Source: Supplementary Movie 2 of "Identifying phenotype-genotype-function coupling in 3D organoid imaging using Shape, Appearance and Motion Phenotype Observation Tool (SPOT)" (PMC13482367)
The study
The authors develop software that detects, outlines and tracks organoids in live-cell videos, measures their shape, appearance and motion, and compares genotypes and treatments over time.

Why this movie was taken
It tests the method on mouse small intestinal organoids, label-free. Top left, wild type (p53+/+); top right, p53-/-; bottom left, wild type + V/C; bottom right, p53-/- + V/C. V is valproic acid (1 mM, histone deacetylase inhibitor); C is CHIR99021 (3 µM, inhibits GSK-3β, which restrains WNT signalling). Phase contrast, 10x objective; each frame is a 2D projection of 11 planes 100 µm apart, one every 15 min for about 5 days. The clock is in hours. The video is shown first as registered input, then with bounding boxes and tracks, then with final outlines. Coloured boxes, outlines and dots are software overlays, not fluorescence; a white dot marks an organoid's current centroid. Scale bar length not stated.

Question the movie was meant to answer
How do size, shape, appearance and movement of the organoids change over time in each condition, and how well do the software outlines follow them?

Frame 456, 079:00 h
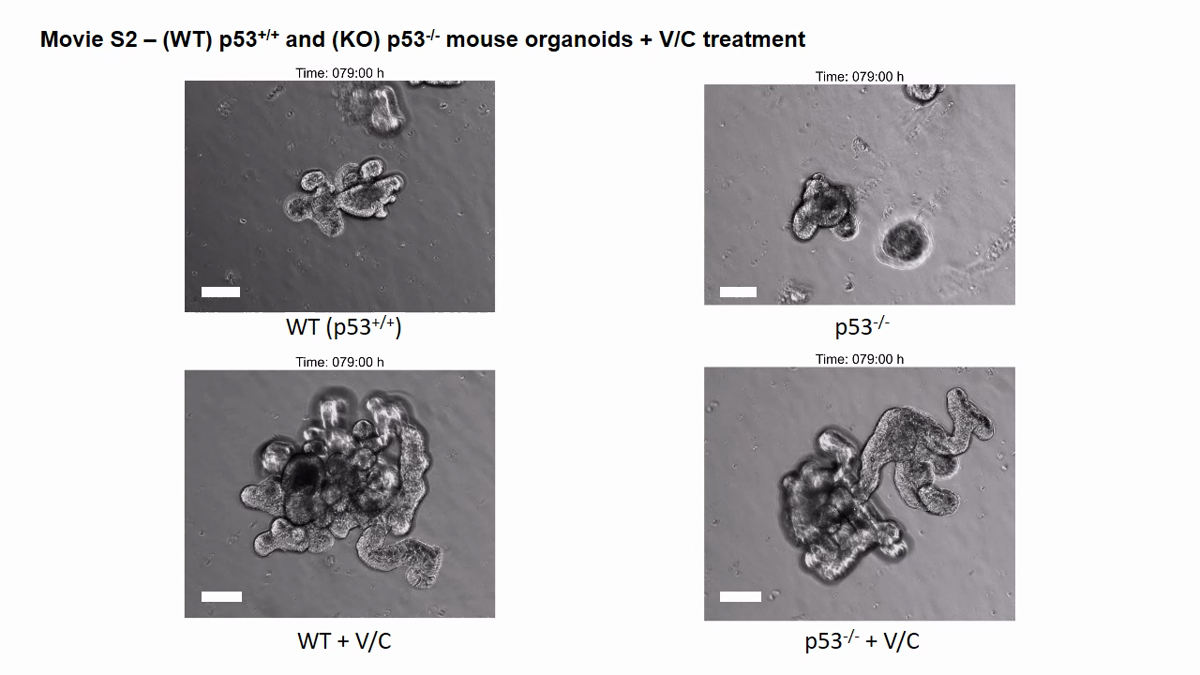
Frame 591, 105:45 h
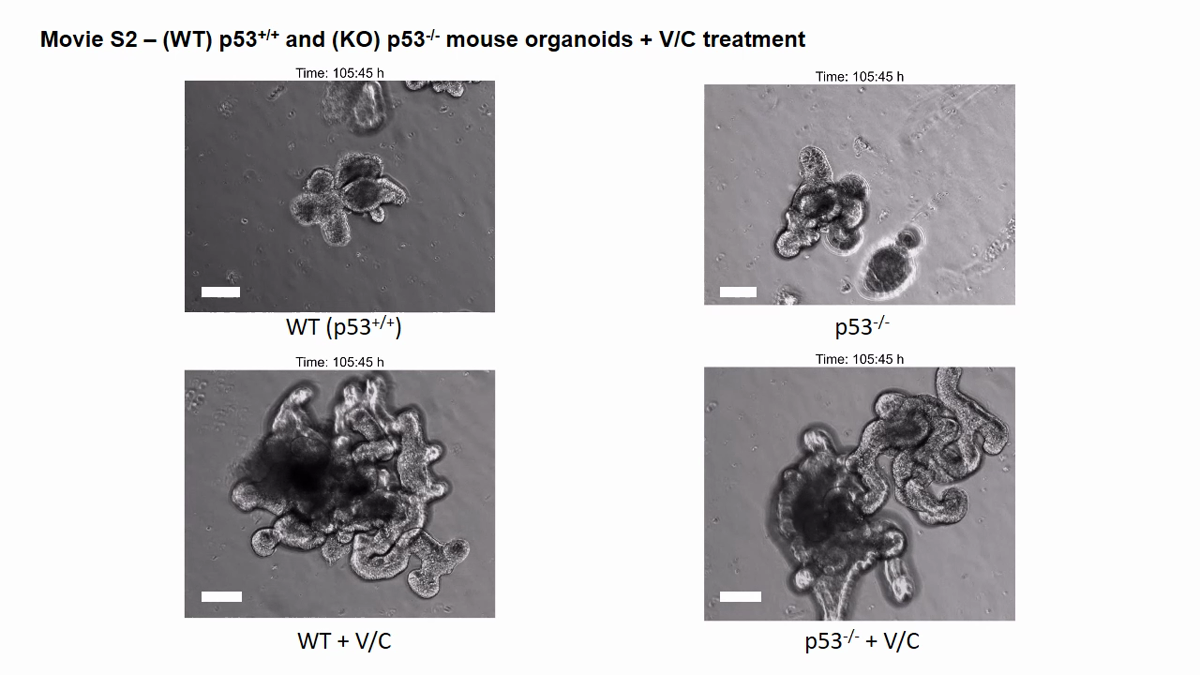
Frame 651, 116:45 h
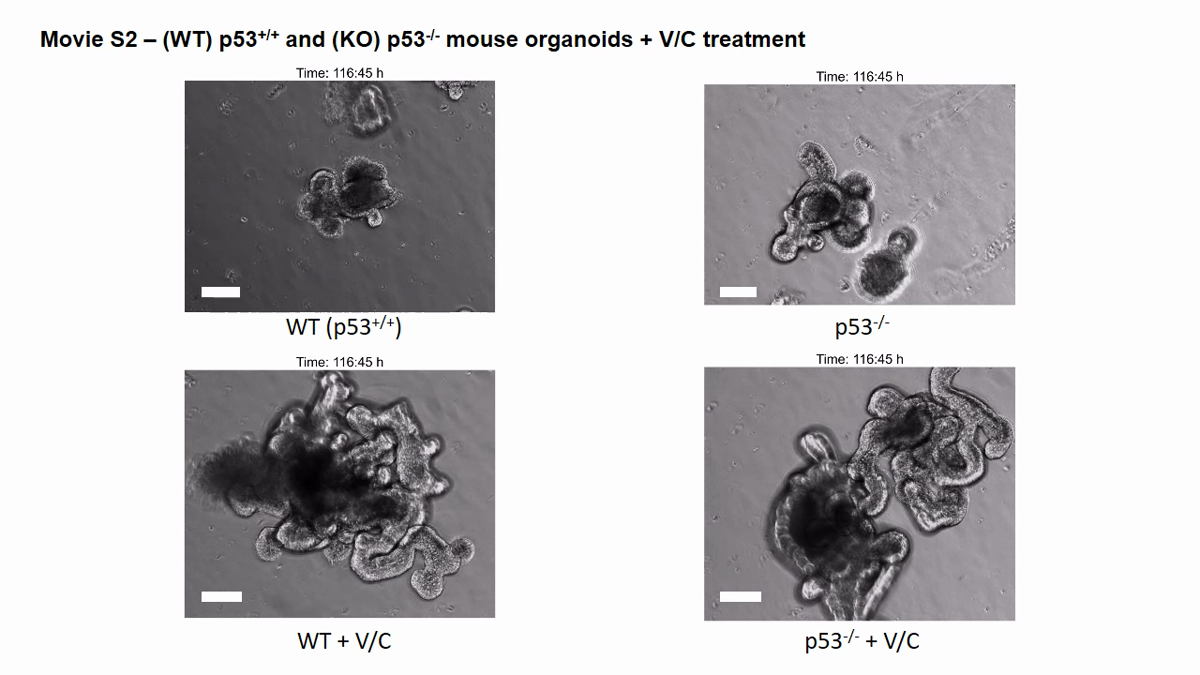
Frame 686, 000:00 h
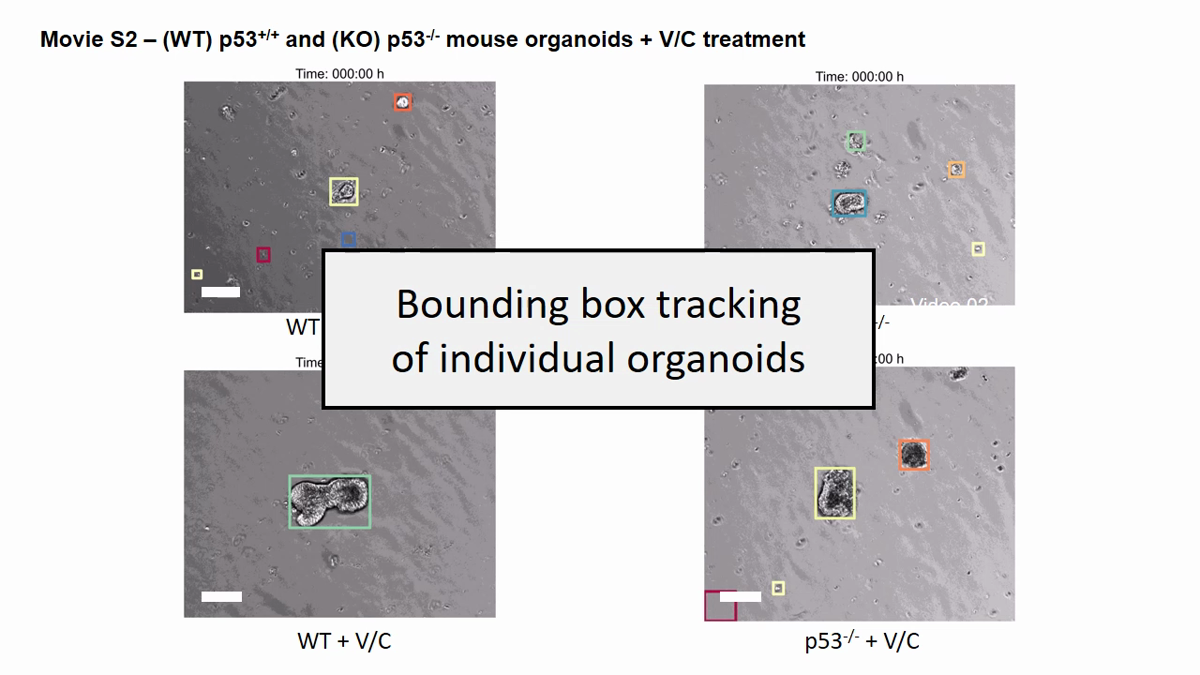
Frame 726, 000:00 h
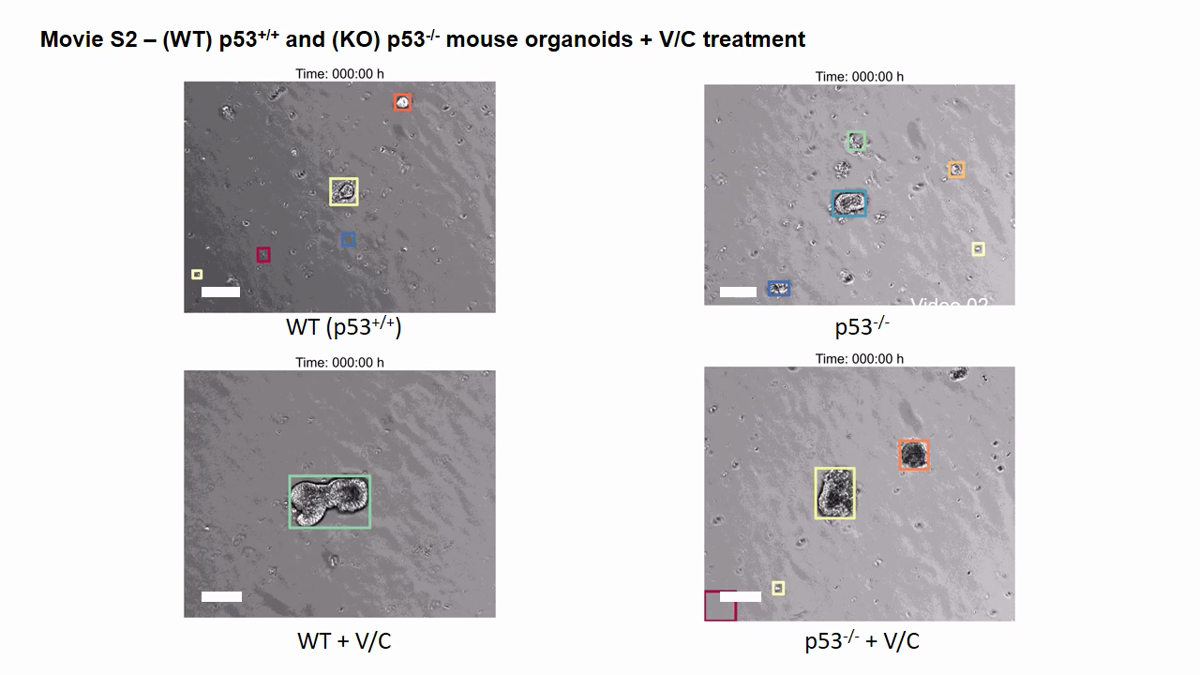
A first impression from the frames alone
A migrating spheroid places its only bud at its rear, facing back along its path. Seen: the sphere travels away from its starting place, becomes lemon-shaped by about 84 h, and pushes out one bud by about 87 h. In the outlined replay (94:30 and 98:30 h) the bud sits on or beside the centroid track, on the side the organoid came from. Inference: travel and bud polarity may share one axis. A stem-cell/Paneth niche could mark the rear, the gel loosened along the path could let the epithelium bulge there, or rear contraction could bias folding. The notes describe the bud and the journey but do not link them. This is one organoid, so chance alignment is a serious alternative.

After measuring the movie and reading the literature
Drifting organoid sprouts a bud roughly behind it
One small gut organoid (1 of the 2 moving organoids that could be judged) slid across its gel and grew a bud on roughly the side it had come from, but a bulge on its front appeared first and the neighbour did not follow the rule, so chance is the simplest reading.

The needed test, bud angle against travel over many organoids in 3D, cannot be run on these files, and the one usable neighbour goes against the idea. What remains is one organoid: 1 of 2 moving ones that stay in frame.

A small intestinal organoid usually starts as a ball and breaks symmetry by pushing out a crypt-like bud. The first reader noticed that one p53-/- ball crossed the gel and then budded backwards.

The event is real. The ball moves down-left past the larger organoid, becomes lemon-shaped at about 84 h, and a round bud is distinct from frame 485, necks by 93 h and persists. The replay's track agrees. Distant gel specks show that the registered movie still drifts about 10-12 px the same way; removing this cuts travel over 65-85 h from 34.5 to 26 px but keeps its direction. The way back is at 59-66 degrees. The bud starts at 40-44 degrees and comes into line only after about 105 h.

Three findings weaken the story. A translucent bulge appears on the front side at 77-79 h, before the bud, and becomes the front pole. So the ball stretched along an axis, with the sharper outgrowth at the back. The main organoid, moving left, puts its lobes in several directions rather than over its streak. And the ball turns dark and haloed from about 57 h, so depth or focus changed, and planes 100 um apart cannot give the 3D direction.

I considered a shared field axis: two other streaks lie at 38-39 degrees and specks drift down-left. But the top organoid moves the opposite way, and the main organoid's streak does not match its own path, so this is weak. Chance is the simplest reading.

The other three movies offered no suitable ball in whole-frame sheets.

Supplementary Fig. 3c and e picture this organoid without comment; passages of the text, supplement and review file make no link. Gut organoid migration with elongation is reported in chicken (PMC6514079), and imposed gel relaxation chooses crypt sites (PMC9858500). Joining the two was not found, but one organoid cannot establish it.

Seen: travel, bud, approximate rear side, earlier front bulge. Untested: any cause, and whether the travel is active, sinking or carried. Ordinary budding aligned by chance or shared axis, about 75%; the path helping to place the bud in this organoid, about 8% as a confident reading.

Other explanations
1. Loosened or debris-filled gel behind the sphere lets the epithelium bulge there (about 10%). FOR: a streak stays in the gel and the bud sits near its lower end; imposed gel relaxation directs crypt sites (PMC9858500). AGAINST: the bud starts beside the streak, the front bulge came first, and 3 of 4 streak/debris pieces simply follow the background. One piece, at (250,45), shifted about 6 px right of the background, with match scores down to 0.59 on the way, so small local gel movement is not excluded.

2. Niche or contractile rear set by migration polarity (about 5-7%). FOR: rear half, and the pole swings into line. AGAINST: no markers; sphere moved only about 1.3-1.4 px/h relative to specks in the 10-20 h before budding; contrary neighbour.

3. Projection effect (about 8-10%). FOR: sphere dark and haloed from about 57 h, so depth or focus changed; extended-focus image from planes 100 um apart. AGAINST: late bud tip is about 50 px from the core centre against a core radius of about 19 px, so it is substantially in-plane.

4. Chance alone is included in the best explanation. Its main support is the main organoid, whose early lobes appear at lower right, lower left and top, not over its streak. Caution: its displacement (x 148 to 132 px) is from a mask whose y value jumps (57, 45.5, 43.8, 53.5) and probably merged with a neighbour; the leftward direction rests on the replay track.

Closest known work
PMC6514079 (opened, passages; nearest): chicken embryo intestinal organoids migrate through Matrigel, about 1 in 10, 144-458 um in 24 h; movers often elongated, static ones more spherical. Same: gut organoids travel in Matrigel and elongate. Differs: species; no bud side measured against direction in the passages read.
PMC9858500 (opened, passages): photopatterned gel relaxation deforms intestinal organoids and crypts form more often there; unpatterned distribution is random. Same: a local cue can choose the bud side. Differs: imposed by light, no migration.
PMC13525618 (abstract only): photoresponsive gel directs daughter crypts; says budding is stochastic in organoids.
PMC12164025 (abstract only): model of curvature-dependent budding.
Left as new: only the single coincidence of prior path and bud side in one organoid. Nothing linking the two was found in 8 searches of open titles and abstracts.

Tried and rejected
Phase correlation gave a false zero drift because boxes held the fixed border or scale bar; replaced by template tracking of specks, which found drift. Of nine specks tried, one failed, two beside the main organoid wandered 41-57 px (gel pushed, or the template locked on to the organoid edge) and one near the sphere jumped 6-8 px around frames 253-349; only five distant ones were used for drift. A local-contrast mask merged halo and debris with the sphere; the Hough tracker stuck at the start before 57 h, so angles are quoted from the dark mask at 58 h onward. Streak axes come from hand-placed boxes; the sphere's own (31 deg) is contaminated and looks nearer 45 deg by eye. Top p53-/- organoid: trailing rounded end at lower left while it moves up-right, mostly off frame, not counted. Wild-type organoid: by eye nearly stationary with buds in many directions, no angles measured. V/C sphere: little travel before lobing.

